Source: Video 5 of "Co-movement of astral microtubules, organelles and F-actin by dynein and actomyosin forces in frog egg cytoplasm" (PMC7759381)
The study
The authors use cell-free, actin-intact interphase extract of Xenopus laevis eggs, in thin chambers between two coverslips, to ask how microtubule asters, organelles and F-actin behave relative to one another when forces act on asters. Asters grow from artificial microtubule organizing centers (MTOCs): beads carrying an activating anti-Aurora kinase A antibody.

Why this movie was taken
It is a second test system in which the motor dynein is anchored to the coverslip, through an antibody to its endogenous adapter HOOK2, so that the rigid glass can exert force on astral microtubules. Three panels show the same field: left, microtubules (cyan, tubulin-Alexa Fluor 647); middle, endoplasmic reticulum (ER; red, DiI); right, F-actin (green, Lifeact-GFP). The printed clock runs from 0.0 to 4.1 min. Scale bar 200 µm. The exact frame interval is not stated.

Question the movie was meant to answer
When dynein is anchored to the coverslip, does the aster move, and if so how, and what do the ER and F-actin do relative to the microtubules?

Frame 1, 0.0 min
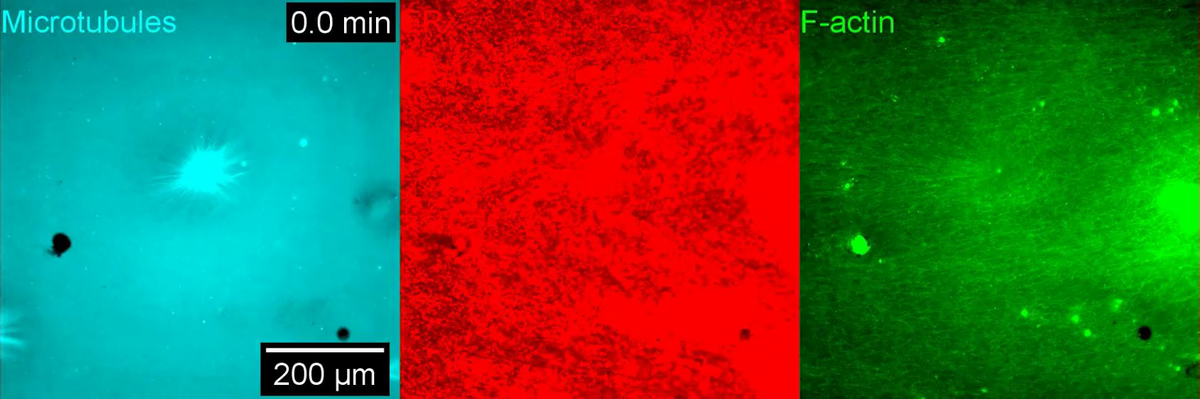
Cytoplasm from frog eggs, held in interphase, is rebuilding a microtubule aster between two coverslips. The bead MTOC nucleates microtubules, which grow outward with their plus ends leading and minus ends mostly toward the centre. Dynein walks toward minus ends. When it is carried on organelles, it hauls them inward. Here HOOK2 antibody fixes dynein to the glass, so a motor that cannot move should instead push the microtubule it holds plus-end first, outward along its own axis. Pulls in opposite directions could cancel in a symmetric aster, while an imbalance should move it. The experiment asks whether that happens, and whether the ER and F-actin are carried along or left behind, which would show how tightly the networks are coupled.

The aster is still small, about 160 µm across to its ray tips, with a dense centre and spiky microtubule bundles; part of a second one enters at the edge of the field opposite the dense F-actin mass, and off to one side. The ER fills the cytoplasm as a patchy network, without clear accumulation at the aster, though the saturated signal could hide it. F-actin forms a continuous mesh of fine filaments, many running roughly parallel, with faint radial texture around the aster and a very dense mass at one edge, of unknown origin. Dynein itself is unlabelled, and one frame cannot reveal motion.

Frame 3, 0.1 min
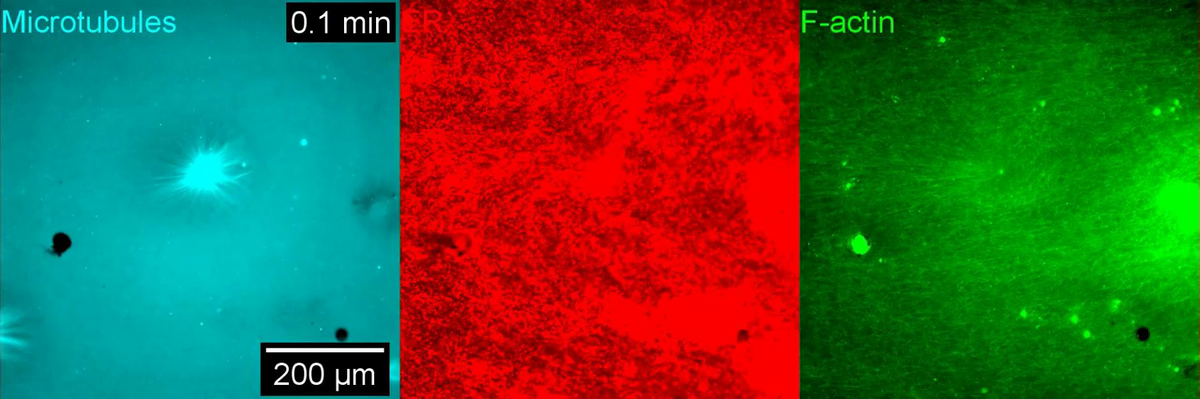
The aster already seems to be moving, so the forces on it are probably not balanced. In this single imaging step of about four seconds its centre shifts 2-4 µm, toward the dense F-actin mass and slightly toward the second aster's side of the field. That would be 0.5-0.9 µm/s, fast for so small an aster, but one step cannot separate an anchored-dynein pull from cytoplasmic flow. The rays are a little more distinct on the side facing away from the mass, which could be growth, outward sliding on anchored dynein or simply a dimmer tubulin background.

With less saturation, the ER now shows a dense patch coinciding with the aster centre, so the earlier lack of clear accumulation was probably masking. Whether dynein gathered it there cannot be told yet.

ER and F-actin texture around the centre shift about 2-3 µm the same way as the aster, the first hint that the three networks move as one. Cytoplasm beside the dense mass edges about 1 µm the other way. This may be contraction or flow, and needs a longer look.

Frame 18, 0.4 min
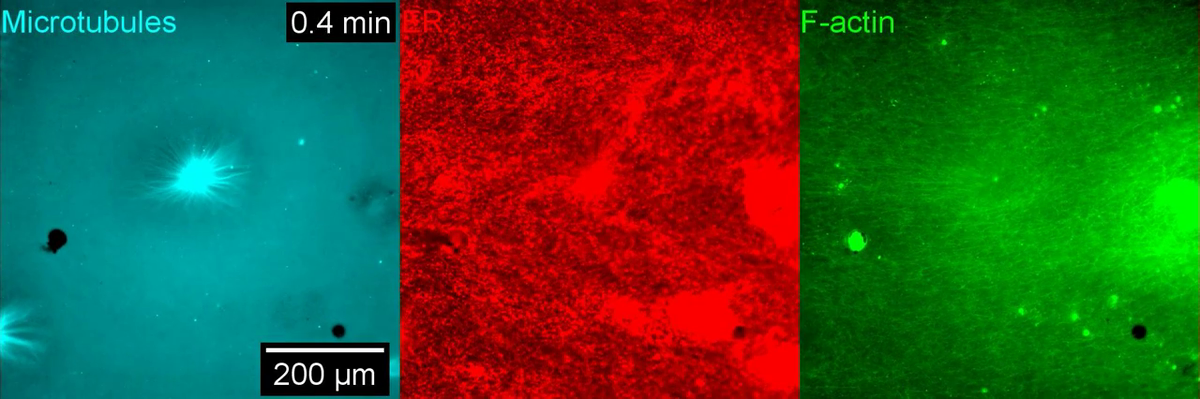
The aster swings through a tight turn, so the force on it is changing direction within seconds. It first carries on toward the dense F-actin mass and the second aster's side until about 0.2-0.3 min, then swings round and moves away from the mass. It covers about 27 µm of path but ends only about 13 µm farther from the mass and 7 µm nearer the second aster's side. Anchored dynein could do this if the rays gripped on one side let go while those on another side take hold. Background flow may contribute, because cytoplasm about 200 µm away on the side away from the mass moves 12-16 µm in the same direction.

The ER patch stands out more sharply as saturation falls. Within about 70 µm of the centre, ER and F-actin texture shift 9-10 µm away from the mass and 6-9 µm sideways, close to the aster's own displacement, which fits mechanical coupling. F-actin shows no hole behind the aster. Cytoplasm farther out on both sides drifts 5-7 µm toward the aster's level, perhaps reflecting actomyosin contraction or return flow. The second aster's rays reach farther into the field, through growth, movement or both.

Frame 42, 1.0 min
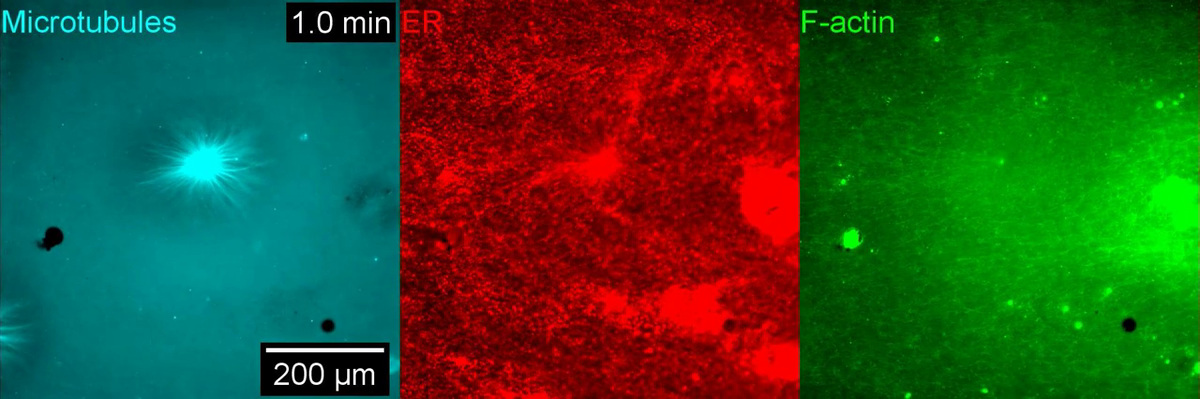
The aster has reversed its sideways motion, as if the side winning the pull has changed. It swings about 24 µm away from the second aster's side until about 0.8 min, curves toward the dense F-actin mass, and has already started back. The curved path is about 36 µm long, a mean speed of about 1.1 µm/s, so the net shift of some 22 µm understates the motion. Rays lengthen and fill in, and the aster widens to about 200 µm, probably by polymerization, giving dynein more track to hold.

F-actin texture within about 70 µm of the centre moves about 24 µm sideways and ER about 21 µm, matching the aster's 20 µm. The actin mesh therefore co-moves with the microtubules rather than being passed through. Between 70 and 120 µm both follow by 16-19 µm, about 140 µm away toward the mass by only 6 µm, and beside the mass by 3 µm. Motion strongest at the aster and fading outward suggests that the sideways swing originates near it and spreads through a coupled, deformable gel.

The second aster's rays first advance, then retreat by about 30 µm, and the ER and F-actin around them retreat with them, opposite to the main aster's turn toward the mass.

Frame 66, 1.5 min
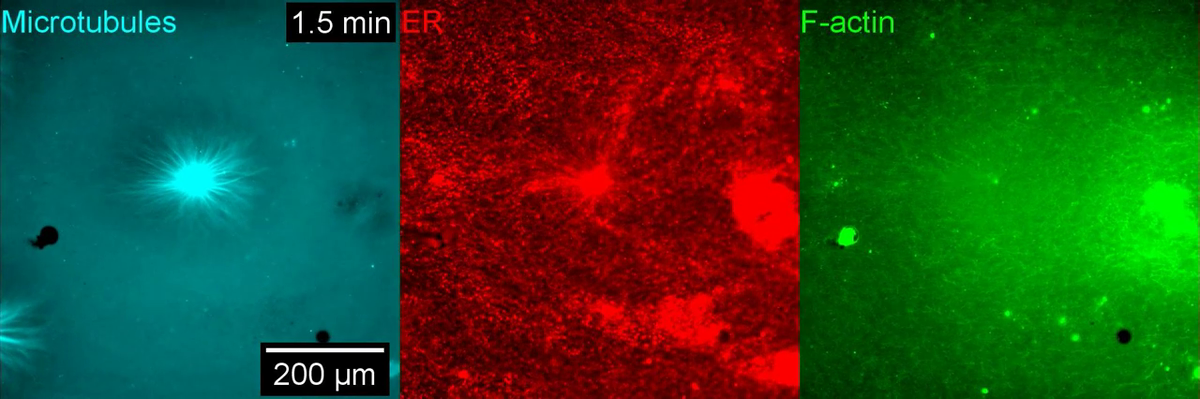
The aster reverses again and swings back about 26 µm toward the second aster's side, so it is oscillating, not gliding on one course. It peaks toward the dense F-actin mass at about 1.1 min, then moves away from it, so the two components trace a loop. Half a cycle sideways takes about 0.6 min. In models of spindles pulled by anchored motors, load-dependent detachment of opposing force generators can produce such reversals (PMC11297845); whether that happens here is a guess. The speed along the path, about 1.1 µm/s, exceeds the 0.3-0.5 µm/s at which purified human dynein glides microtubules (PMC4158905), though dynein cargoes in cells can move faster.

Flow also contributes: cytoplasm by the dense mass drifts about 17 µm away from that edge, much as the aster does, but only about 9 µm sideways. The sideways swing is therefore mostly the aster's own.

ER and F-actin within about 70 µm move 25-27 µm sideways with the aster, and 21 µm at 70-120 µm, so both reverse when it does. The ER patch looks more star-shaped, probably because membranes are held along rays. Filament texture around the aster is fainter but leaves no wake. The second aster's rays advance again.

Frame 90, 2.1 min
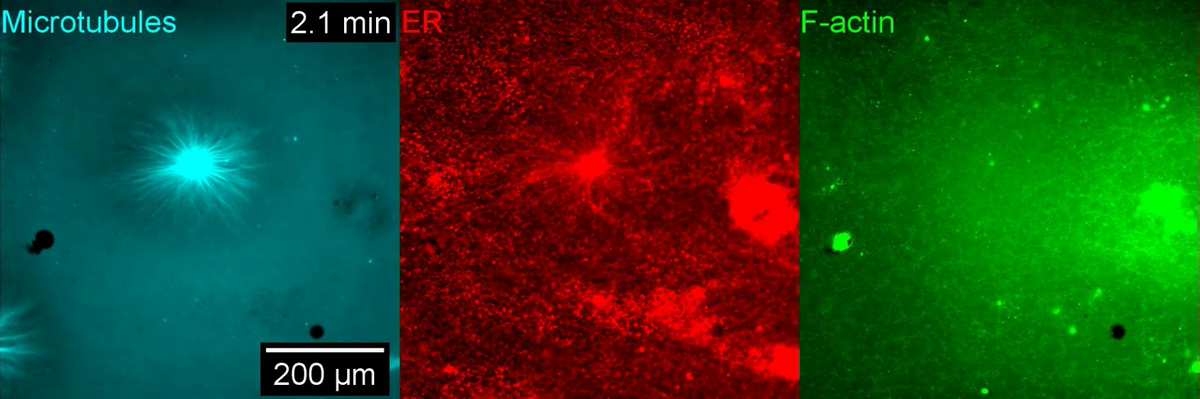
The aster swings back once more, about 25 µm away from the second aster's side, and so nearly retraces its previous stroke. It reaches its farthest point from the dense F-actin mass at about 1.8 min, then returns toward it. Sideways turning points at roughly 0.8, 1.5 and 2.1 min put the period near 1.2 min, and the stroke has not shrunk as the aster has grown. Repeated reversals suit opposing groups of anchored dynein that win by turns better than a lasting pull from one side, although dynein itself is not seen.

The aster is rounder, about 240 µm across, with more rays on all sides.

ER and F-actin within about 70 µm move 25-26 µm with the aster, and 18-19 µm at 70-120 µm. Beside the aster's line of travel they follow by only 3-6 µm at 140-200 µm, but along that line, about 180 µm away, they follow by 10-19 µm. The cytoplasm is thus pushed and pulled along the stroke and sheared beside it, as expected of a connected gel. Parallel actin filaments near the aster are now hard to see, yet the remaining mesh still reverses with it. Around the second aster, rays and cytoplasm move 12 µm sideways the opposite way.

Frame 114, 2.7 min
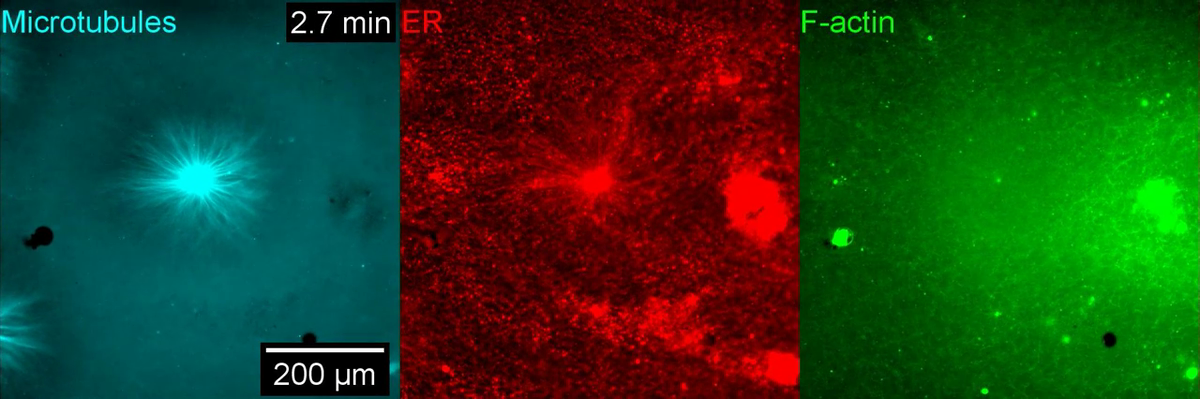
The aster reverses again, swinging about 25 µm toward the second aster's side, so the net force keeps alternating instead of holding one direction. It moves some 10 µm toward the dense F-actin mass until about 2.4 min and then partly back, keeping the looping path. The alternation persists while the aster widens to about 255 µm, so added rays have not yet locked it in place by drag or by balanced pulls.

ER and F-actin within about 70 µm both move 24 µm sideways with the aster, and 18-20 µm at 70-120 µm. Along the stroke, about 180 µm from the centre, they still follow by 12-20 µm. Beside it the motion falls to 6-9 µm at 140 µm toward the mass, and turns 4-7 µm the other way at 200 µm on the opposite side and near the mass itself. Forward motion along the stroke with backflow beside it is what a force acting at the aster should cause in a confined, coupled cytoplasm. A whole-field drift would not look like this.

ER strands radiate farther from the central patch, probably held along rays. F-actin leaves no wake. Rays and cytoplasm around the second aster shift about 8-13 µm sideways in antiphase and advance slightly.

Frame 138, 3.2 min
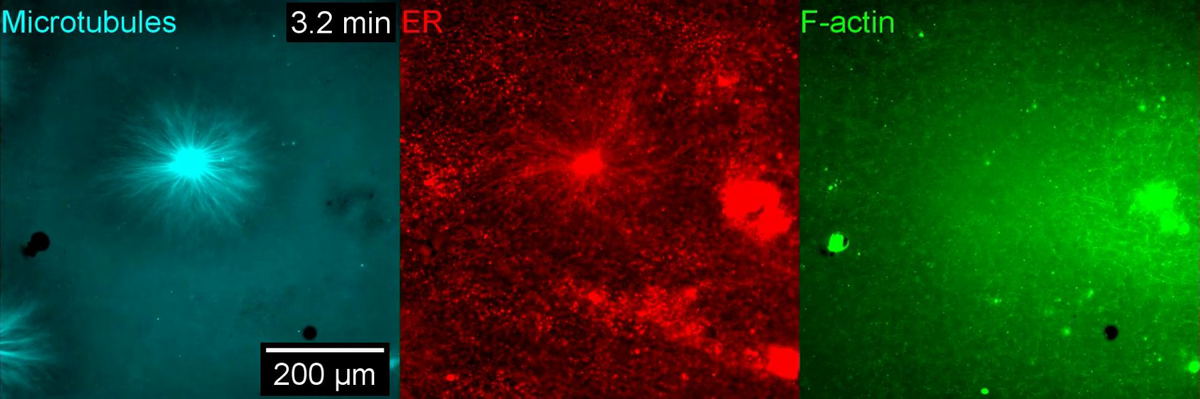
The aster makes another return stroke, about 28 µm away from the second aster's side, ending close to where it was a full cycle earlier. It also moves some 15 µm away from the dense F-actin mass until about 3.05 min, then starts back. The regular cycle suggests a self-sustained oscillation, in which each excursion weakens the pull that caused it. Switching among anchored dyneins could do this, but rhythmic flow from neighbouring asters is not excluded.

The aster is now about 270 µm across and nearly round. ER and F-actin within about 70 µm move 25-27 µm with it, and about 20 µm at 70-120 µm. Along the stroke, some 180 µm from the centre, they follow by 13-24 µm. Beside it, at 140-200 µm, they follow by only 2-6 µm, and cytoplasm near the mass moves about 6 µm the opposite way.

ER strands radiate on most sides, probably along rays. Sparse F-actin specks on both sides of the centre follow the aster, and the surrounding mesh keeps pace, so F-actin is carried and not left behind. Rays and cytoplasm around the second aster swing about 15-20 µm sideways the other way, so the neighbours move out of step, perhaps because backflow links them.

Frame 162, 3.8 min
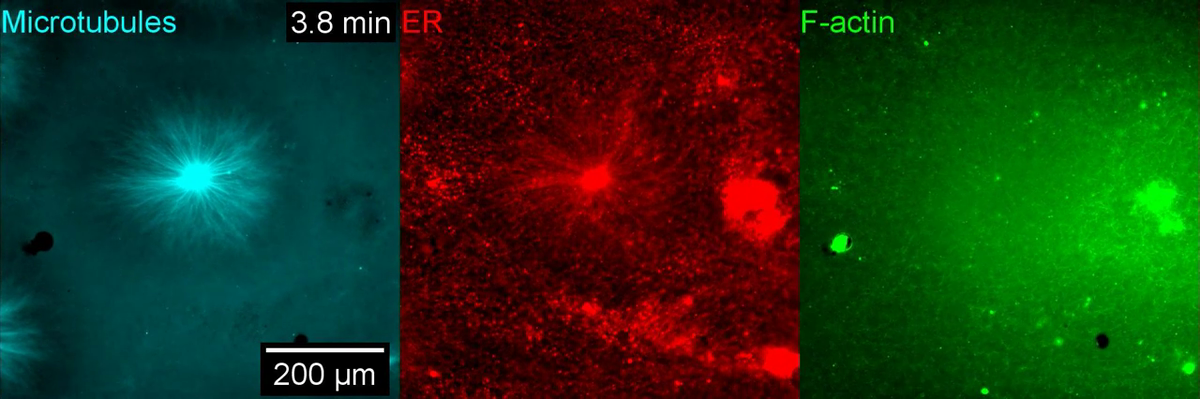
The aster swings back again, about 25 µm toward the second aster's side, in step with its earlier cycles. It moves about 15 µm toward the dense F-actin mass until about 3.6 min and then turns away. Each sideways stroke still lasts about 0.6 min and spans about 25 µm although the aster is now about 300 µm wide, so a larger aster has not visibly slowed the rhythm. Anchored motors may gain rays to pull as drag rises, but that is a guess.

The zone that moves with the aster has broadened. ER and F-actin within about 70 µm follow by 24 µm, and at 70-120 µm by 21 µm. About 140 µm away toward the mass they now follow by 13-15 µm, where the ray tips now reach, and about 200 µm away on the other side by 8 µm. Near the mass the cytoplasm slips 1-4 µm the other way. Coupling thus tracks the reach of the microtubules.

The ER patch keeps pace and its radial strands lengthen with the rays. F-actin still shows no wake. The second aster's rays retreat about 15-20 µm together with the ER and F-actin around them, so they are mostly carried, and need not be shortening.

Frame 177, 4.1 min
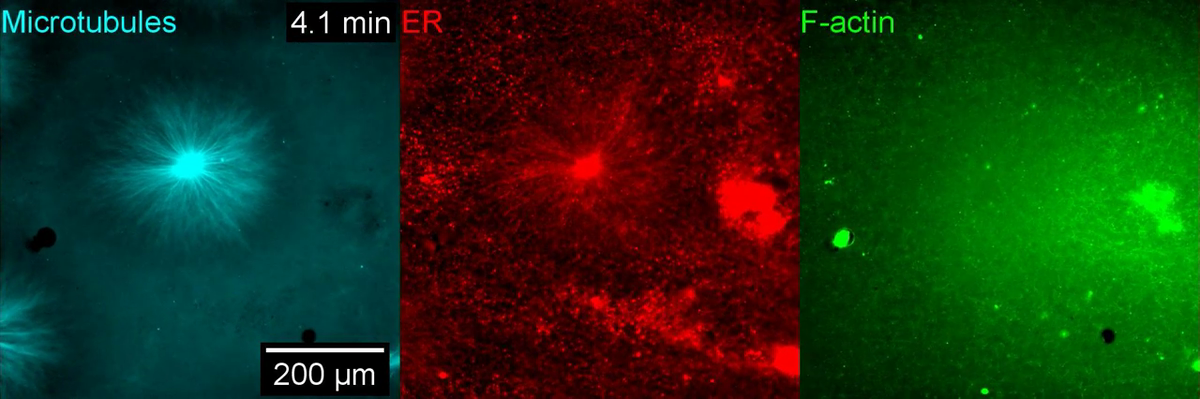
The aster is on another return stroke as the movie ends, about 20 µm away from the second aster's side at about 1.2 µm/s along its path. It also moves about 12 µm away from the dense F-actin mass until about 4.0 min and then turns back toward it. The force on it is therefore still alternating, and nothing shows the oscillation dying out even though the aster is now about 310 µm across and evenly rayed. Anchored dynein remains the likely driver, because the glass gives motors something rigid to push against, but its engagement is not seen.

ER and F-actin within about 70 µm follow by 18-20 µm and at 70-120 µm by 15-17 µm. Along the stroke, about 180 µm from the centre, they follow by 11-15 µm. Cytoplasm beside the mass moves 2-5 µm the other way. The aster and its ER and F-actin thus move as one composite in the interior, giving way to sheared cytoplasm outside.

The second aster's rays and the cytoplasm around them advance about 15-20 µm toward the mass while the main aster moves away from it, so the two remain out of step.

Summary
In this extract, MTOC-nucleated microtubules grow outward while coverslip-anchored dynein can push them along their axes, so unequal pulls should move an aster. The main aster oscillates. From about 0.3 min it swings to and fro sideways (along the field's edge with the dense F-actin mass), with strokes of about 25-30 µm and turning points near 0.3, 0.8, 1.5, 2.1, 2.6, 3.2 and 3.75 min, a period of about 1.2 min. A second swing, toward and away from the mass, has a similar period and is out of phase, so the path is a loop. The aster travels about 275 µm at about 1.1 µm/s yet ends only about 25 µm from its start. Its looping track creeps about 4 µm/min away from the mass, while debris and the mass itself drift 40-60 µm that way. Meanwhile the aster widens from about 160 to 310 µm and becomes rounder. Its radius grows about 18 µm/min, close to the 20 µm/min reported for such asters (PMC5207775). ER is concentrated at its centre and, increasingly, along its rays. F-actin stays continuous, although its parallel filaments near the aster become hard to see by about 2 min.

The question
Yes, the aster moves: it oscillates in two dimensions without visible damping over about three cycles. ER and F-actin move with the microtubules. Within about 70 µm of the centre, their texture follows every reversal with about 95-105% of the aster's motion, and at 70-120 µm with about 75-80%. F-actin was measured here outside the bright centre, so the result does not rest on the central speck. Any delay is shorter than the 4 s imaging interval and could come from imaging the channels one after another. Farther out, the sideways motion persists ahead of and behind the aster but fades or reverses beside it, as expected of a connected gel pushed locally in a thin chamber. These measurements average over tens of micrometres, so slippage of individual filaments or ER tubules is not excluded.

Anchored dynein is the likely driver but is not seen. This movie has no control without HOOK2 antibody. In the study's aster-separation movie, asters move along nearly straight paths at roughly 5-12 µm/min without such reversals, although conditions may differ in other ways. Shared flow contributes most to the component toward and away from the mass, which cytoplasm near the aster's level on its far side follows almost fully out to the field's edge.

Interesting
1. The oscillation keeps its period and nearly its stroke while the aster doubles in width. Opposing groups of anchored dynein that detach under load could alternate, as modelled for spindle poles (PMC11297845), with pulling sites rising along with drag. The keratin movie of oscillating asters gives a similar period, about 1.15 min. Confidence is high in the rhythm and low in its cause. Vary HOOK2 antibody density, inhibit dynein acutely, and compare control-antibody glass.

2. The second aster's rays and surrounding cytoplasm move roughly in antiphase to the main aster. Backflow through the shared gel may link the two, or each may oscillate on its own motors. The opposition is clear, its cause uncertain; only part of that aster is in view. Compare isolated asters with pairs at known spacing, and fragment F-actin to weaken the link.

3. The dense F-actin mass coincides with an ER mass, and both drift about 40-45 µm toward the aster's side of the field, as does debris elsewhere. Contracting actomyosin may gather membranes and drive this slow drift, but bulk chamber flow is an alternative. Inhibit myosin II and map flow with tracer beads. The puncta in the outlying ER are already visible by 0.5 min, once saturation falls, so they are not good evidence of late fragmentation.

